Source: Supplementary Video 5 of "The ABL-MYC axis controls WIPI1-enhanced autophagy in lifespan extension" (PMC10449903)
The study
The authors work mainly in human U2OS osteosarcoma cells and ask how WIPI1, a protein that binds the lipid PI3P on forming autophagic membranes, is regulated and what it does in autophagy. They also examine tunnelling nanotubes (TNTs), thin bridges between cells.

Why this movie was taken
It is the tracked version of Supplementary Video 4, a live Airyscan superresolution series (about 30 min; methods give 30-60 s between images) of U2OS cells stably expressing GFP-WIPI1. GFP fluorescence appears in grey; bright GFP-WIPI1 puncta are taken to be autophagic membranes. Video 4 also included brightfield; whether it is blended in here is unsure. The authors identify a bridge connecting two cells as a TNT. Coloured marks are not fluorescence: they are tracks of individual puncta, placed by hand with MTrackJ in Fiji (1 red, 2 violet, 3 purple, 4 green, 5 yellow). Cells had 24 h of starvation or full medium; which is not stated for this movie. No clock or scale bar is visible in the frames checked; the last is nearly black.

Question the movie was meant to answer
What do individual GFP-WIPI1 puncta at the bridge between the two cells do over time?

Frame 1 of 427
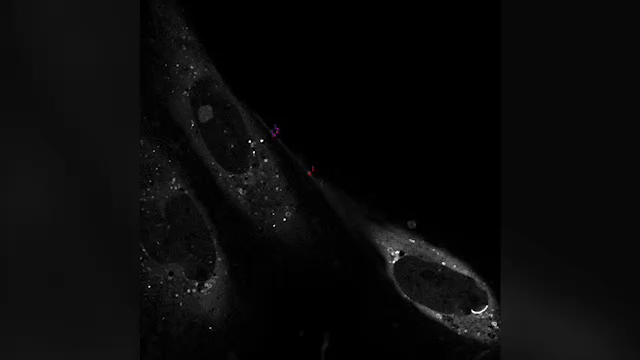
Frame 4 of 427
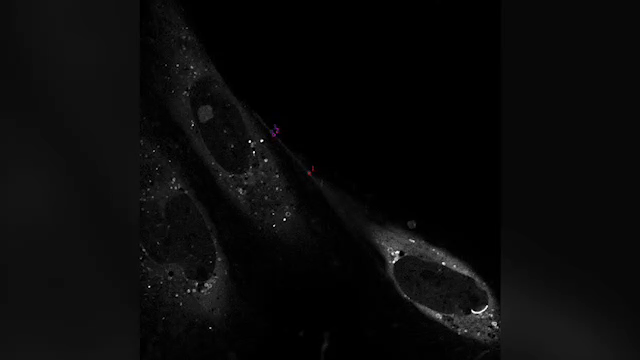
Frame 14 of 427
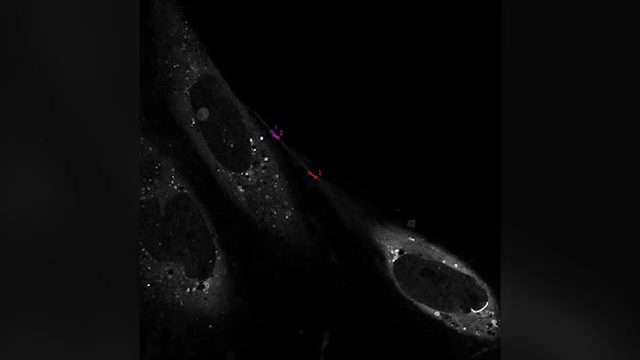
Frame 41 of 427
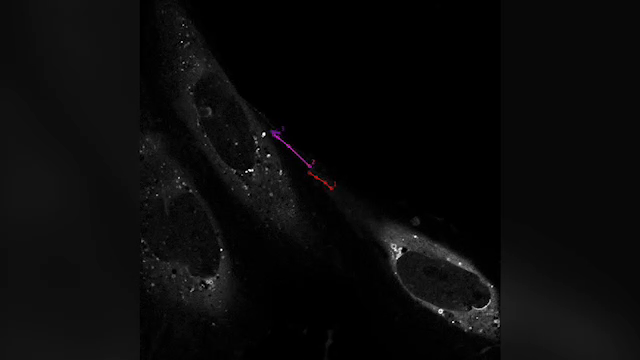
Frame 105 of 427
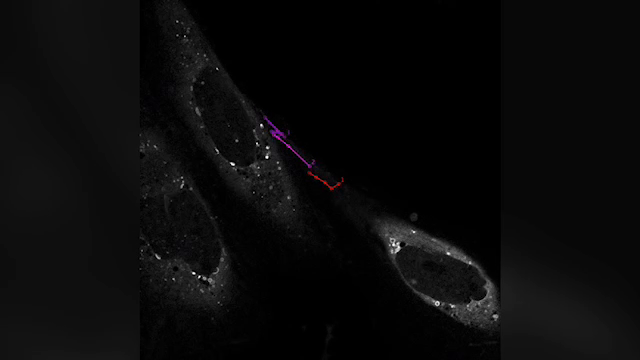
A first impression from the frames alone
One perinuclear site goes from coated crescent to bare vacuole to irregular sheet to compact ring. Seen: a bright WIPI1 crescent lines a dark round compartment indenting the nucleus (frames 1-41). The crescent is lost while the dark compartment remains (about 61-212). By frame 230 the round compartment is no longer evident and an irregular, pointed WIPI1 sheet sits at the same place. By 290-301 a ring appears, and by 326-361 it is smaller and brighter. Notes treat the crescent and the sheet separately. Inference: a large vacuole may lose its PI3P coat, deflate into a crumpled membrane that regains WIPI1, then round up as a smaller vesicle. That would be two rounds of PI3P on one organelle, as might occur on a shrinking macropinosome or endosome. Successive unrelated membranes or z-motion could look similar.

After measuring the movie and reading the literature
WIPI1 patch beside nuclear lobe compacts into ring
In one cell, the supposed empty vacuole is most likely a lobe of the nucleus; a bright WIPI1 crescent on it fades to a faint patch, and about ten minutes later a bright WIPI1 patch in the nuclear notch rounds into a ring and tightens.

What cannot be tested comes first. This is one site in one cell, in one plane, with one label. No DNA, lamin, PI3P, DFCP1, LC3 or ER marker exists, so membrane identity and cause remain open.

The first reader proposed that a vacuole loses its WIPI1 coat, deflates and rounds up. The shapes are mostly real, but the 'vacuole' is most likely a nuclear lobe. Its GFP (median 18) matches nucleoplasm (17), whereas one true vacuole in the same cell reads 0-2; it is nearer nucleoplasm in 31 of 31 images, though 4 readings stray by more than 5 levels. Video 4, the same recording, shows nuclear texture and a continuous nuclear edge in brightfield. The lobe is still visible near the end, so it did not collapse. A thin bright line around it near image 12 leaves some doubt about its geometry.

A 6 um WIPI1 crescent on the lobe fades in about 3-4 min. For about 10 min no bright structure is seen, but the site is not at background: it exceeds every sampled cytoplasm position in 11 of 12 gap images, partly through passing dots. I therefore cannot decide between separate recruitment events and one dim membrane domain that regains WIPI1.

At about 15 min a bright pointed patch fills the notch, becomes a ring at about 20 min and a compact body by 23-27 min. Between images 22 and 28 area falls by 31-42% at three thresholds, while aperture GFP is 7728 and 7760. That total nevertheless wanders between 5778 and 9071 over the whole patch-ring period, and the radius measure rises again at images 29-30 as a neighbour enters. Compaction is well seen; conservation of the WIPI1 pool is only suggested.

Ring compaction occurred in 1 of 5 large perinuclear structures I followed in 4 cells; another spread and dimmed instead.

The authors identify this class, in other cells, as clustered phagophores at omegasome-like, PI3P-dependent sites. Their bridge panel and the supplements I opened do not describe this site. The nearest result, DFCP1 omegasome constriction in U2OS (PMC10329651), is smaller or faster: lifetimes 200-450 s; omegasomes near 1 um in another study. 

Conclusion: observation partly confirmed; vacuole interpretation not supported. What remains is a single large WIPI1 patch that compacts into a ring beside a nuclear lobe, a new case of a known kind.

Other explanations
1) First reader's deflating vacuole or macropinosome: about 4%. Against: nucleoplasmic GFP in 31 of 31 images, no vacuole-like contrast, still present near the end.
2) One persistent flat membrane domain beside the lobe dims, then regains WIPI1 (two rounds of WIPI1, but on a perinuclear patch, not a vacuole): about 40%. For: residual brightness at the notch in 11 of 12 gap images, visible as a faint smooth patch; patch centre about 1.5 um from crescent centre (inferred). Against: the excess is small, passing dots add to it, and perinuclear cytoplasm may simply be brighter there.
3) z-motion: about 15% for loss of the crescent or arrival of the patch. For: single plane, about 22 px XY drift. Against: nuclear outline area in the 8 of 32 images segmented is 3459 to 3213-3342 px, a weak test because it does not cover most images.
4) The ring is a WIPI1-coated endosome or autolysosome: about 25% on identity; no marker to exclude it.
5) Encoding or saturation: does not explain a sequence over many images, but limits intensity totals. The smooth brightfield area at the site may be a blend/codec effect and is not used.

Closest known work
Nearest: PMC10329651 (opened): DFCP1 omegasomes in U2OS grow into a ring, then constrict; mean lifetime 330 s, WT range 200-450 s. Same: ring contraction of a PI3P-effector structure. Differs: GFP-WIPI1, ring about 2 um, visible at least 12 min, starts as an irregular patch in a nuclear notch. What is left as new: one example of a large patch-to-ring compaction with WIPI1. PMC10449903 (source, opened): same class of perinuclear structure; no ring compaction described. PMC9562894 (opened): omegasomes peak near 1 um, then shrink and disappear. PMC4493456 (opened): nothing relevant in the words searched. PMC3399381 (abstract only): WIPI-1 vesicles around bacteria.

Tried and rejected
My earlier 'nothing in the gap' was rejected after a cytoplasm-control test. My earlier 'area halves, total constant' was narrowed after testing three thresholds and fixed apertures. A first control aperture 16 px away gave site means of 67-84 in gap images 3-15 against 52-60, but may lie near thinner cell edge, so it was replaced by the 280-plus-position control. Fixed-threshold nuclear segmentation worked in only 8 of 32 images. Fixed-box measures in other cells are crude: left structure 21670 (image 11) to 2238 (image 15); middle sheet area 52 to 278 px (images 28-30) as mean fell 112 to 62, i.e. spreading rather than compacting. Searches for a closer precedent found none.

